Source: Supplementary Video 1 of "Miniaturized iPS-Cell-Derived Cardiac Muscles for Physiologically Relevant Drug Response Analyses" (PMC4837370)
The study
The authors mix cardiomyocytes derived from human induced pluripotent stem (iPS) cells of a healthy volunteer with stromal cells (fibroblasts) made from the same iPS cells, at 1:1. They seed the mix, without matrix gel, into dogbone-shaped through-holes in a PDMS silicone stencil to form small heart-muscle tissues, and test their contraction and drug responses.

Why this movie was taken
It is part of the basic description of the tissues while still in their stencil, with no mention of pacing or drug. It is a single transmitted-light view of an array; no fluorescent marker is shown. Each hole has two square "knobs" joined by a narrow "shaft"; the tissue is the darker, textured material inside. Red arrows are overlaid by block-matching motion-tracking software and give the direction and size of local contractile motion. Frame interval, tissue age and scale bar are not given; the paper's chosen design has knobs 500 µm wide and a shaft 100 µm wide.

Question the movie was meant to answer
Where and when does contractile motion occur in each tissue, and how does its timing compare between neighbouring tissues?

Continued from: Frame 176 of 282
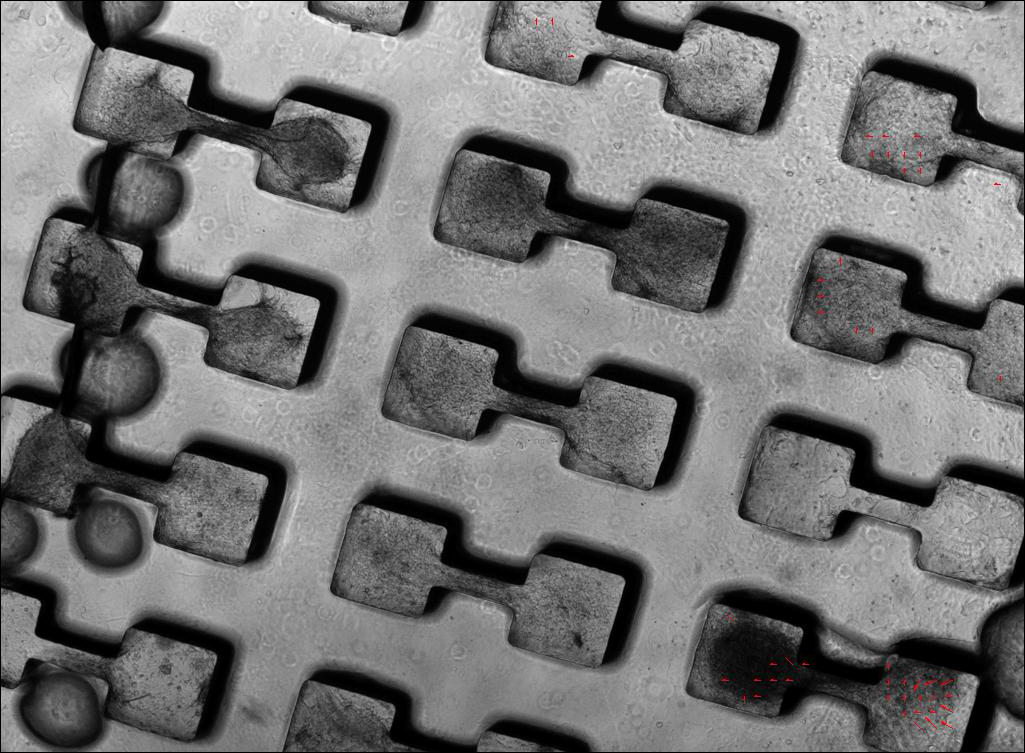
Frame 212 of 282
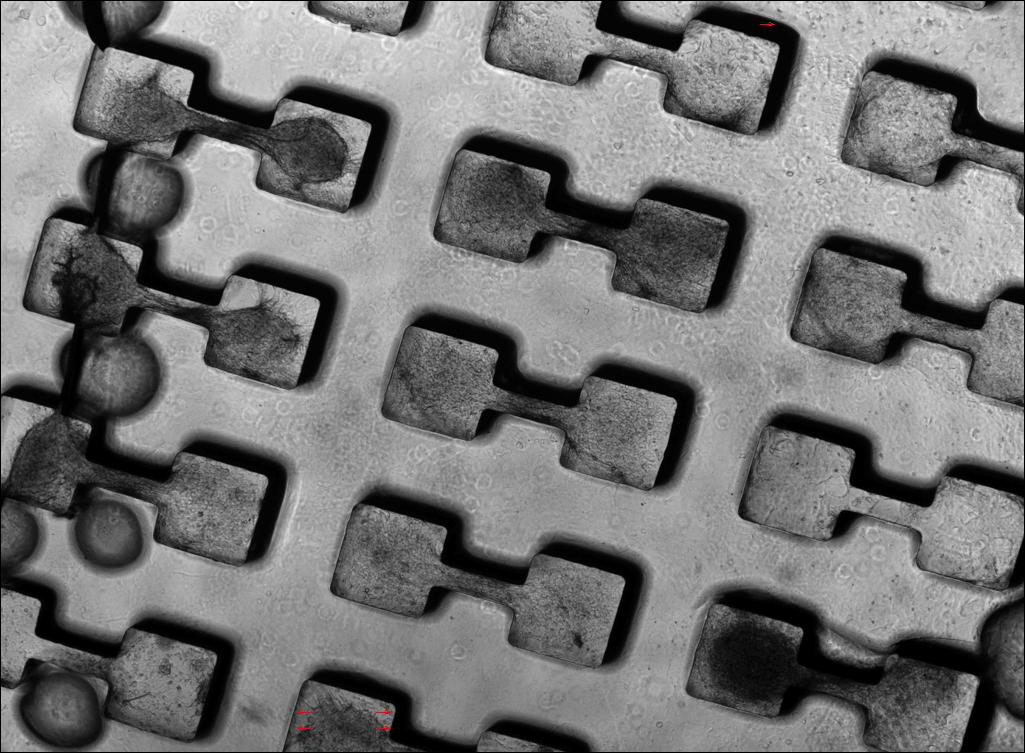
The central muscle and its lower neighbour beat one after the other. The lower neighbour shortens toward its knob centres at 187-189 and spreads outward at 194-196; the central muscle shortens at 189-191 and spreads outward at 196-199, about two frames behind. They have stayed within about three frames of each other in every beat so far while their cycles ranged from 25 to 30 frames, so loose coupling or similar rates are both possible.

The edge trio shortens at 179-182 and recoils at 185-191, the third again a frame ahead of the second and the first level with the third. Its next beat starts at 207 in the fourth, third and second muscles and at 209 in the first. By 212 almost all vectors are gone, but the trio is holding its shortening and not resting.

The upper-corner muscles relax at 176-179, shorten at 192-194 and relax again at 198-201, keeping their 22-frame cycle. The darkest muscle shortens at 194-197 and relaxes at 200-202, about 43 frames after its last start and two to three after the upper-corner group, whose beat at 170 it passed over. The dense corner muscle, which started at 176, spreads back at 186-189. The same ten-frame spacing at 85-96 and 131-141 shows a consistently long hold.

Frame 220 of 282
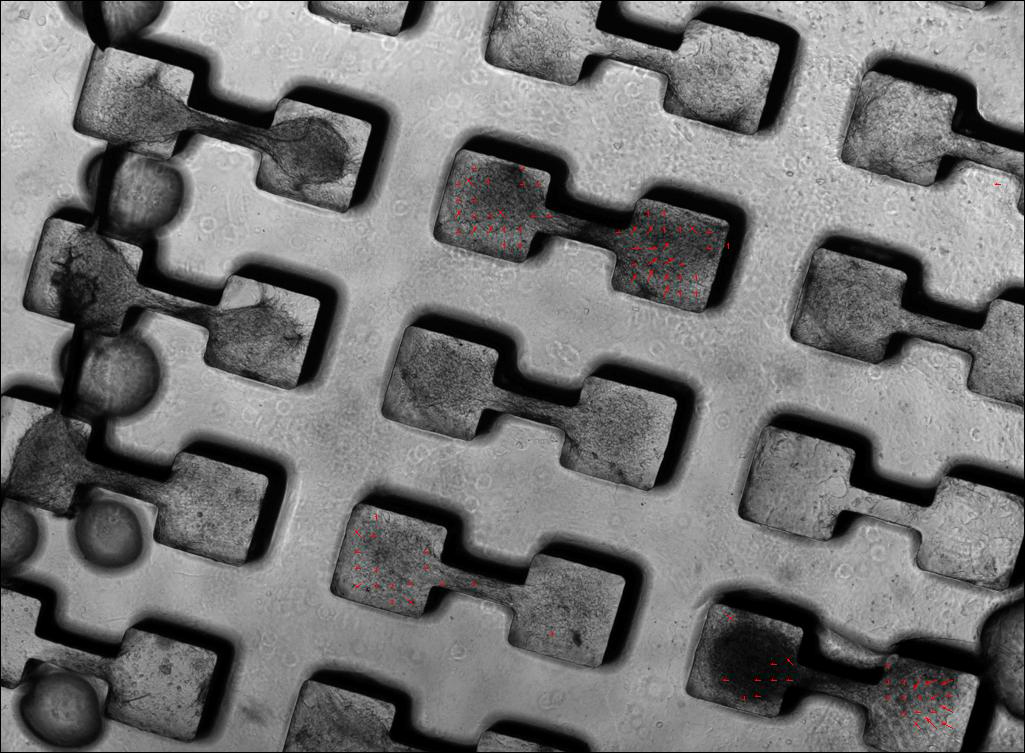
New beats start in several muscles while the edge trio relaxes. In the third edge muscle, tissue spreads back from 213 in the knob beside the dark band, then along the shaft and in the opposite knob at 214-217. The second recoils at 213-217 and the first at 215-218, six to eight frames after they shortened at 207-211. The second's rhythm thus stays at 26-27 frames. In all three the far knob recoils later than the band-side knob, as in earlier beats, which could reflect conduction delay or a longer contraction there.

The upper-corner muscles shorten together at 214-217, keeping their 22-frame cycle, and the palest muscle shows a few inward vectors at 217-218. The dense corner muscle shortens in its lighter knob at 219, then in both at 220, about 44 frames after its last start. All five of its observed starts have come about five frames after every second upper-corner beat. Separate pacemakers would be unlikely to keep that delay; excitation blocked on alternate beats along a hidden cell bridge is a better guess, but no bridge is visible.

The lower neighbour of the central muscle shortens at 213-216, before the central muscle contracts at 216-218. Its renewed motion at 220 is relaxation. The darkest muscle starts at 219, about 25 frames after its last beat.

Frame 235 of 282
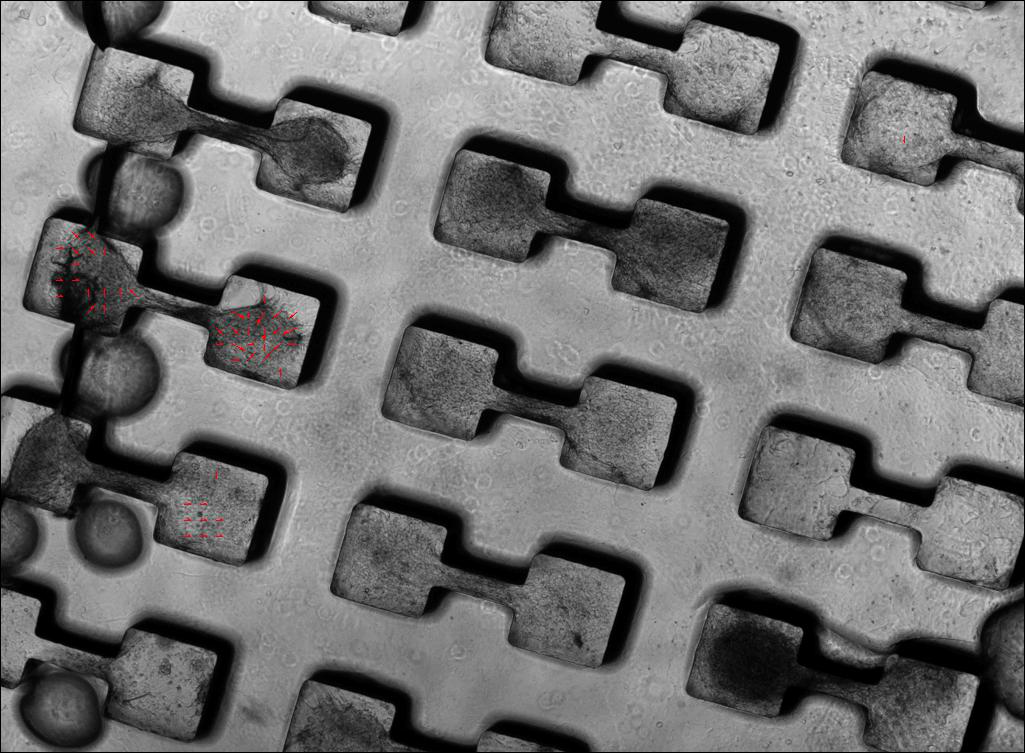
The beats seen at 213-220 now run through relaxation, each on its muscle's own schedule. The upper-corner muscles spread outward toward their walls at 221-224 and are still by 225, completing that cycle. The central muscle spreads outward in both knobs at 223-226, while its lower neighbour finishes in the opposite knob at 223. The darkest muscle pauses at 223, then relaxes with weak motion at 225-229. The dense corner muscle waits longest, moving along its shaft and lighter knob only at 229-232, about 10 frames after shortening. Once it starts, the outward stroke is about as quick as in other muscles, so its shortening is held for longer and not released more slowly. At its slow rate a longer action potential and calcium signal is a probable cause.

The edge muscles start their next beat in the usual order. The fourth and the third's band-side knob and shaft move from 232, the third's far knob by 235, and the second from 233 and strongly at 235, about 26 frames after its start at 207. The first has not moved by 235, which fits the two to three frames by which it often trails.

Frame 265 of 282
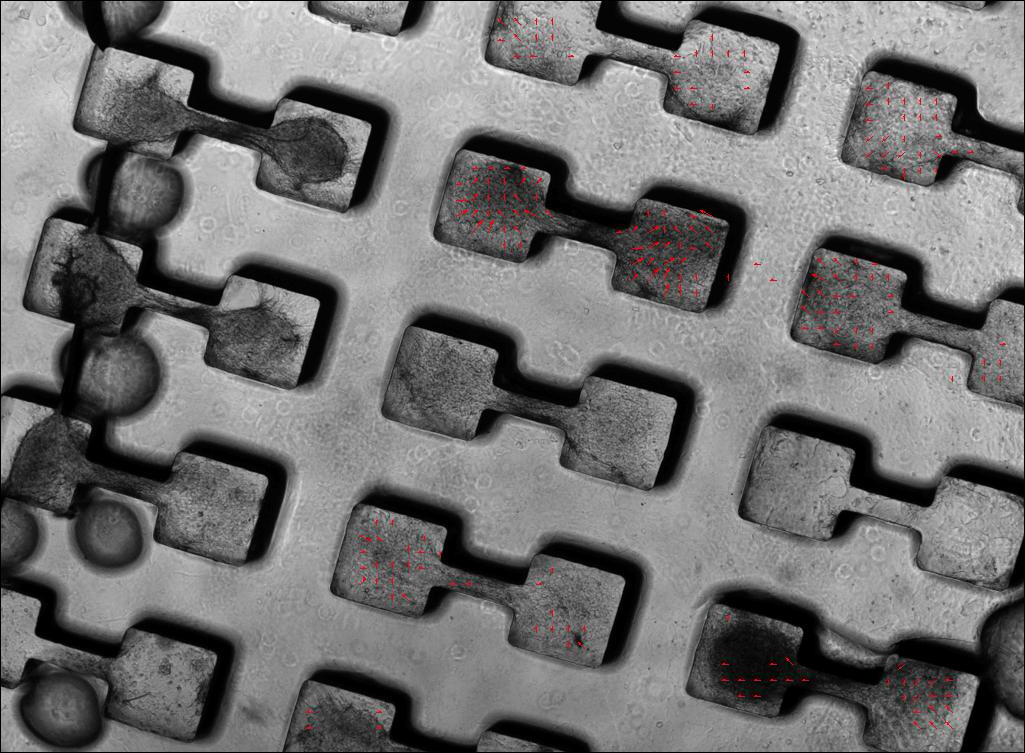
The array completes another round of beats, with a shared pause at 255. The first edge muscle shortens at 236-238, just after the second, and the trio spreads back at 239-244. At 259-260 the third and fourth start again, the second is only beginning at 260, and the first starts at 262. This is the usual order, and the third has led the second by about one frame in every beat, which makes coupling along this edge likely even though its path is unseen.

The lower neighbour shortens at 239-242 and relaxes at 246-249; the central muscle shortens at 242-244 and relaxes at 249-252, about three frames behind. The faint motion at 250 is therefore the central muscle's recoil.

The upper-corner muscles shorten at 235-240 and again at 258-262, with relaxation at 243-246 and from 264. The palest muscle shows a few inward vectors just after each shortening, at 239 and 261. In the darkest muscle, tissue in both knobs gathers inward at 264-265, a fresh contraction about 45 frames after its last start, with no beat between: it passed over the upper-corner beat near 237 and follows the one near 259. The dense corner muscle shortens from 263, about 44 frames after its last start and again five frames after that group.

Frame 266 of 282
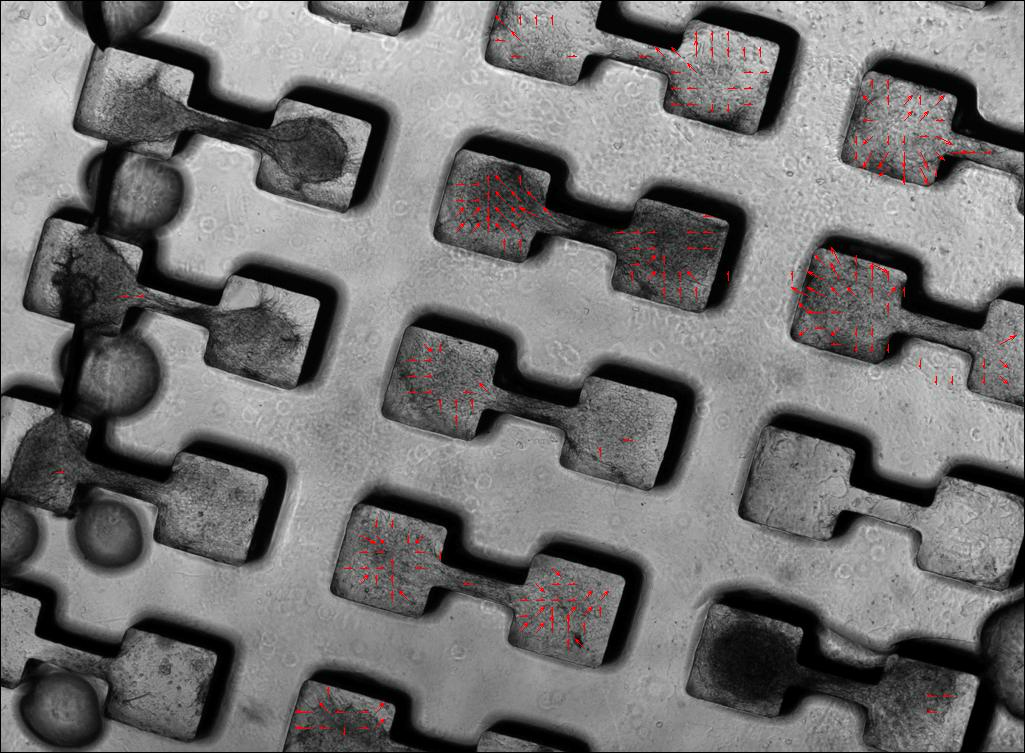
The array's muscles are caught at different stages of their beats. The upper-corner muscles are relaxing: small vectors at 265 grow into clear outward spreading toward the knob walls at 266. Six frames after the motion at 260, this fits the expected contraction, with elastic recoil restoring length as cross-bridges detach.

The darkest muscle is still shortening, but unevenly. Vectors shrink in the knob facing the upper-corner muscles while the other knob keeps gathering inward, consistent with excitation reaching one knob first, though a difference in stiffness could also do this. The central muscle starts mainly in the knob nearer the edge trio, with only two vectors in the other, and its lower neighbour's motion, begun a frame earlier, strengthens in both knobs.

The dense corner muscle is almost still after shortening since 263, probably at peak shortening. The edge trio is nearly motionless too, but still drawn in by the beat that began at 259-262; the few vectors in the second and third are probably the first sign of recoil.

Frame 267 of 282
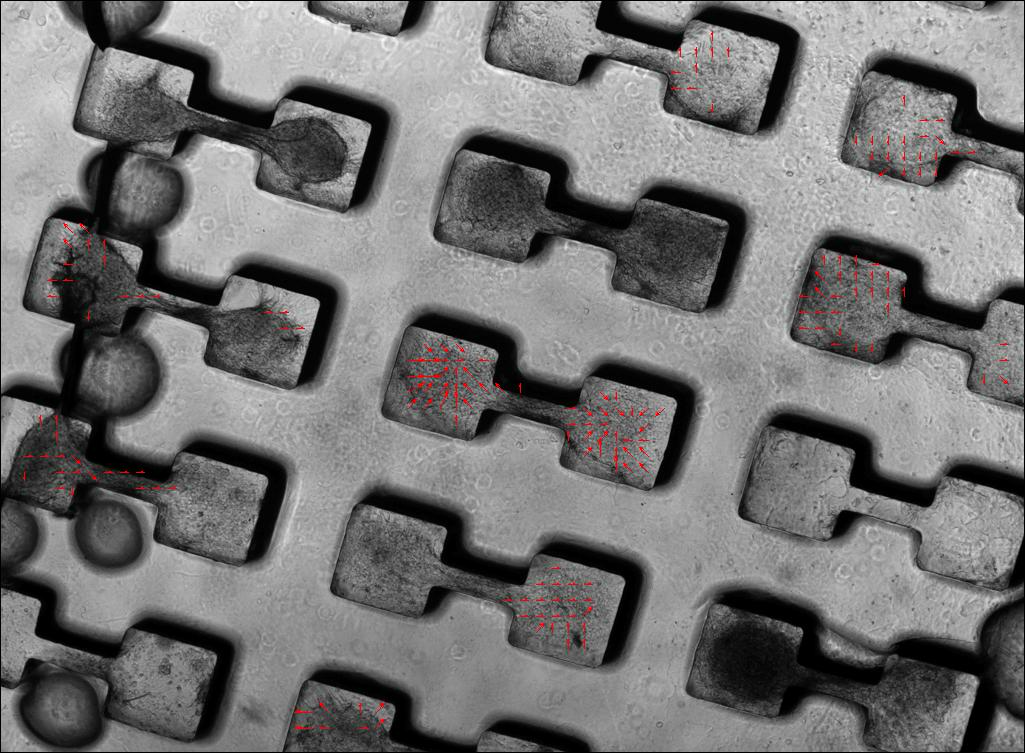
The central muscle is now contracting as a whole. At 266 motion was largely confined to the knob nearer the edge trio; one frame later tissue in both knobs converges on their centres. This suggests excitation starting at one end and crossing the shaft, probably through gap junctions. The delay is at most about a frame, and in earlier beats either knob could be slightly ahead, so a shifting start site or a stiffer far knob reaching the tracking threshold late is also possible. Its lower neighbour is slightly ahead: its nearer knob has stopped while the far one still moves, as a similar conduction delay would produce.

The darkest muscle has stopped in both knobs, probably holding peak shortening. The dense corner muscle is still too, and the upper-corner muscles' relaxation is fading.

The second and third edge muscles begin to relax together: tissue spreads outward mainly in their band-side knobs and shafts, about seven frames after they started to shorten, so the lone vectors at 266 were the start of this recoil. The first, which began its beat later, stays drawn in and still.

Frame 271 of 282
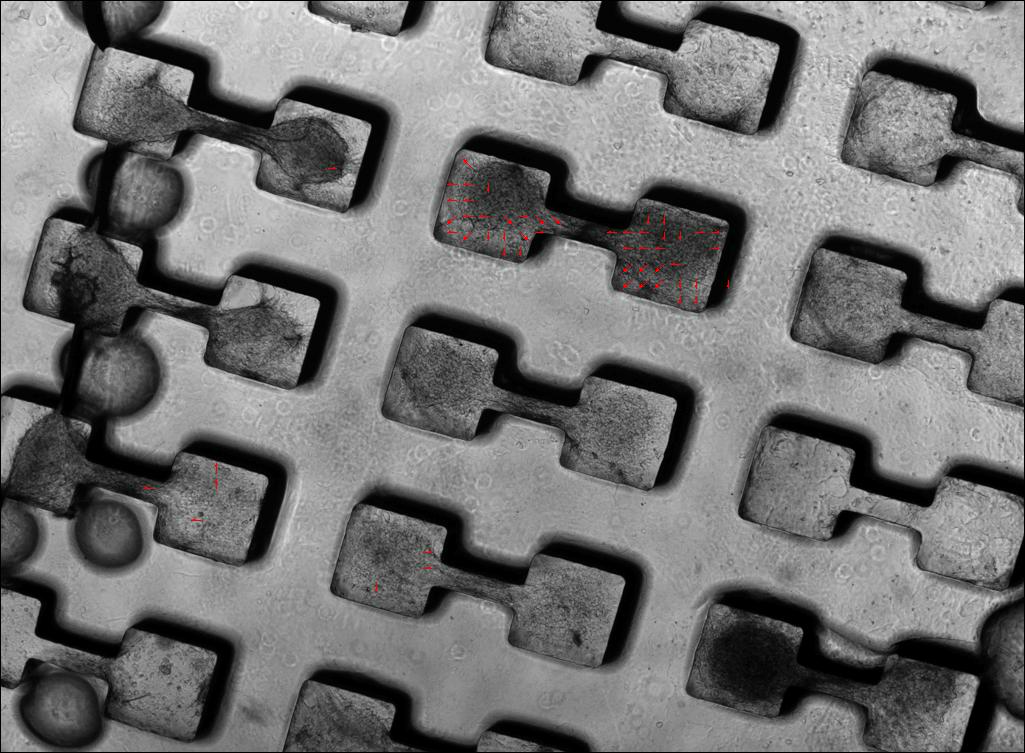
The darkest muscle moves from held shortening into relaxation, and the same knob leads both strokes. After staying still through 269, its tissue begins to spread at 270, mainly in the knob facing the upper-corner muscles, then moves outward in both by 271. That knob also finished shortening first, which strengthens the case for excitation reaching it earlier, although regional stiffness could still contribute. The central muscle keeps converging through 268, is almost stopped by 269 and then stays still, probably holding peak shortening. The lower neighbour's few vectors at 271 may be early relaxation.

The first edge muscle completes the trio's return stroke. Its tissue spreads outward in the band-side knob at 268, one frame after the second and third began, and in both knobs at 269-270. In all three, the band-side knob recoils before the far knob, and in the first and second it also shortened slightly earlier. This permits excitation arriving from the band side, but similarly placed pacemakers or a longer contraction in the far knob could also explain it. The trio is nearly still by 271, while the dense corner muscle remains motionless, probably still holding its shortening.

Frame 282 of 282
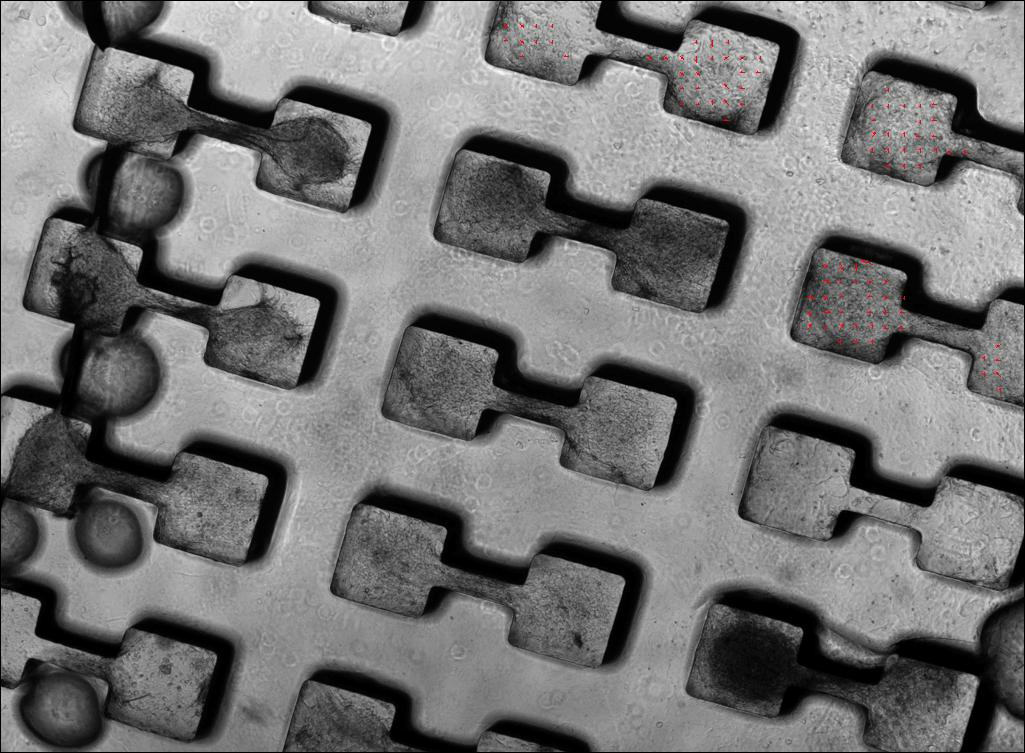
The beats begun around 263-267 now finish relaxing, muscle by muscle. In the darkest muscle, the knob facing the upper-corner muscles is nearly done at 273 while the other still spreads outward. The central muscle's knob nearer the edge trio recoils first at 273, the other joining by 275. Each muscle thus relaxes in the knob order in which it shortened on this beat, which supports a conduction delay across the shaft, though regional stiffness remains possible. The lower neighbour recoils in both knobs at 273, slightly ahead of the central muscle. The dense corner muscle moves in its shaft at 273 and lighter knob at 274-277, again about 10 frames after shortening. The edge trio, already relaxed by 271, rests.

After quiet at 278, two upper-corner muscles stir at 280 and all three move by 282, about 22 frames after 260, probably their next contraction. Their rhythm has been the steadiest in the array. The central pair and the edge muscles run at other rates and shift in phase against it, as separately paced tissues would, whereas the dense corner muscle has kept a fixed delay to every second beat, which separate pacing would not easily give.

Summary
Each dogbone holds a miniature heart muscle whose iPS-derived cardiomyocytes beat without reported pacing. In cardiac tissue generally, pacemaker-like cells fire, gap junctions spread excitation, and calcium-driven sarcomere shortening follows. Here, knob tissue gathers toward its centre, pauses, then spreads back toward the walls, so each beat gives two bursts of vectors with a still, shortened phase between. The central muscle shows this at 79-90 and the darkest at 264-274. Stretched matrix and wall attachments probably restore length.

Every muscle whose beat can be followed contracts repeatedly, most holding their shortening for about 6-7 frames. The upper-corner muscles beat every 22 frames throughout. The edge muscles beat every 26-27 frames, the second and third without a missed beat. The central muscle and its lower neighbour beat every 24-31 frames, within about four frames of each other. The dense corner muscle beats every 44-45 frames, and the darkest at irregular intervals of about 25-44. The palest muscle, between the upper-corner group and the dense corner muscle, shows only a few inward vectors, but just after each upper-corner beat, so it probably beats very weakly. The array never beats as one, and no lasting change in tissue shape is evident.

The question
Largely answered. Motion occurs mostly in the knobs, converging during shortening and diverging during relaxation; shafts carry fewer vectors, probably because the tissue there is narrow and pulled from both ends (80, 87, 265-271). Within a muscle, both knobs move in every clear beat, starting within about a frame of each other.

Between muscles, rates are similar but not identical, and timing is not exactly synchronous. The study's authors take this to mean that the tissues are electromechanically independent. The upper-corner group, the edge muscles and the central pair do shift in phase against one another, as that reading predicts. Three relations fit it less well. The upper-corner muscles stay within about a frame of each other in nearly every beat. The third edge muscle leads the second by 1.0-1.5 frames in all ten beats, and their cycle lengths vary together. The dense corner muscle starts 4.7-5.0 frames after every second upper-corner beat, six times out of six. The first edge muscle is tied more loosely, from one frame ahead of the second to three behind. Without a frame interval, none of this converts to beat rates or conduction speeds.

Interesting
First, fixed delays suggest that some separate holes are coupled. Fibroblasts can link two cardiomyocyte networks electrically, with slow and sometimes failing transmission [PMC3123623], so a hidden film or bridge of stromal cells could do this; the dark band beside the edge trio, probably a slit in the silicone, is one possible path there. Force passed through the silicone is an alternative, although the walls show no clear motion. Confidence that the timing is linked is high for the second and third edge muscles and the dense corner muscle; the path is a guess. Cutting between holes, or pacing one muscle, would test it.

Second, the dense corner muscle may be blocked on alternate beats, and the darkest may follow only some upper-corner beats (after those near 14, 36, 81, 103, 149, 193, 215 and 259, but not those near 59, 126, 171 or 237). In patterned human iPS-derived atrial-like cardiomyocytes, narrow-to-wide junctions give 2:1 block at high pacing rates, and added fibroblasts make conduction fail at lower rates [PMC6610482]. For the darkest muscle, an irregular pacemaker of its own is equally possible. Voltage imaging with a gap-junction blocker would separate these.

Third, the dense corner muscle holds its shortening for about 10-11 frames but then relaxes as quickly as the others. A longer action potential at its slow rate is more likely than slow recoil from stiff tissue. Pacing it at the upper-corner rate, with calcium recording, would test this.

